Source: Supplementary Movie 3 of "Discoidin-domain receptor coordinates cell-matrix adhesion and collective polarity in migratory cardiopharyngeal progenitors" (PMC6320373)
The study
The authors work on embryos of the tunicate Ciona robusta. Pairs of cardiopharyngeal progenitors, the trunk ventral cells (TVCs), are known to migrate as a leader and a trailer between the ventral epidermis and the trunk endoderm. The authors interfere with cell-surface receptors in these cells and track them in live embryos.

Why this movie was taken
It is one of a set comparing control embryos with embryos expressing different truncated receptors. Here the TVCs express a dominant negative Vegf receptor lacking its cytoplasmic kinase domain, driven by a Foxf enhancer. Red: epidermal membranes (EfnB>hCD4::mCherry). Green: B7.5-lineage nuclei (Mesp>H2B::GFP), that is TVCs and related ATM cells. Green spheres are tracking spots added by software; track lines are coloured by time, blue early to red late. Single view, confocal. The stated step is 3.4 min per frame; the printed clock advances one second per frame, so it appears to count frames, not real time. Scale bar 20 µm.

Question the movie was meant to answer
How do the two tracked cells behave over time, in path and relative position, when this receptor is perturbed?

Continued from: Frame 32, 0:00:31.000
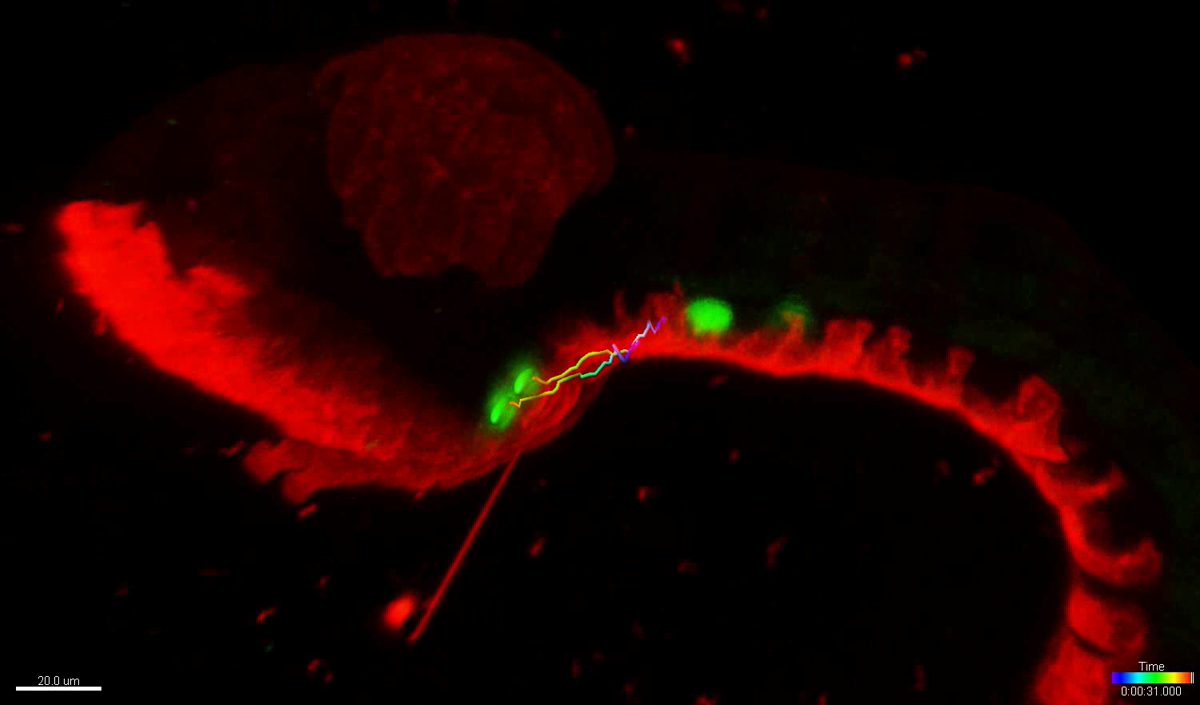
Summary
TVCs are cardiopharyngeal progenitors that normally leave their ATM sisters and travel as a polarized pair between ventral epidermis and trunk endoderm. Here the Foxf enhancer drives a kinase-less Vegf receptor, probably blocking that input mainly in the TVCs.

The pair starts at the trunk-tail junction. Until clock 0:00:08 (about 27 min at the stated rate), embryo bending probably dominates its movement. Convincing separation from the ATM cells begins by 0:00:12. The TVCs then advance almost in lockstep, fastest from 0:00:12 to 0:00:24 at roughly 0.5-0.6 µm/min, before slowing to about 0.2-0.25 µm/min by 0:00:31 (about 105 min). The rear cell closes to about 7 µm at 0:00:24, then the spacing recovers.

Each nucleus moves about 35 µm net in projection, keeping 7-10 µm spacing. The trunk tip itself moves forward about 19 µm, so trunk elongation or embryo movement supplies part of that distance. Still, the front nucleus passes from about 9 µm tailward (at 0:00:08) to about 5 µm headward of a strand root on the nearby ventral epidermis, so much of the travel is probably real migration over the substrate. Meanwhile the tail curls and then straightens, while H2B::GFP resolves the ATM nuclei left at its base.

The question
The two TVCs take short, roughly parallel paths toward the ventral anterior side and keep their order throughout. At 0:00:00, 0:00:16, 0:00:24 and 0:00:31 the same cell is nearer the head. The axis between them starts only about 15° off their overall path and ends about 20° off it, with a brief swing to about 25-30° near 0:00:20, so they stay close to single file. The shared early zigzags probably reflect embryo movement.

In the companion control movie the pair also keeps its order, about 8-11 µm apart, moves about 36-37 µm in projection over a slightly longer recording and slows at the end. Unperturbed TVCs are known to stay committed to their leader and trailer positions (PMC8700272). In the companion movie with a truncated Ddr receptor, by contrast, the two cells exchange the front position and finish side by side. By these measures this embryo resembles the control.

The movie answers the descriptive question clearly for this embryo, but only partly shows the receptor's role. One embryo per condition, seen at different angles, without a TVC membrane marker or a measure of receptor activity, leaves a subtle defect in cell shape or protrusion, a variable defect and incomplete block all possible.

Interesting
1. Ventral epidermis at the trunk-tail junction bears thin hCD4::mCherry-positive strands, short at 0:00:00, about 30-45 µm long by 0:00:16 and about 50 µm by 0:00:24. Three are visible early, two by about 0:00:11 and one at 0:00:31, when a terminal bulb remains in place after its strand has vanished. They could be membrane tethers pulled from cells stuck to the surroundings, and that last loss could be a tether snapping. Similar strands appear in the control movie, so they do not depend on the Vegf receptor block. Their presence is certain, their nature is not. Unmounted embryos, electron microscopy and cutting a strand by laser would test this.

2. Ventral tail epidermal cells change from a continuous band into separated, finger-like profiles, first seen around 0:00:13-0:00:18 and clear by 0:00:24. Tail elongation may stretch or interleave the cells, with mosaic labelling exposing gaps. Similar profiles appear in the tails of the companion Egfr and Fgfr movies, so this is probably general tail morphogenesis. I am sure of the change, less of its cause. A uniform membrane marker and three-dimensional cell tracking would test it.

3. The ATM nuclei move from about 10 to 20 µm apart between 0:00:16 and 0:00:31, while the TVC nuclei stay within 7-10 µm. ATM cells may be carried apart by tail extension while TVC contact holds the pair together. In the control movie the ATM nuclei also spread, from about 14 to 19 µm, so part of the larger change here may be rotation of the pair into view. The mechanism is a guess. Depth-resolved tracking and perturbing TVC adhesion would test it.

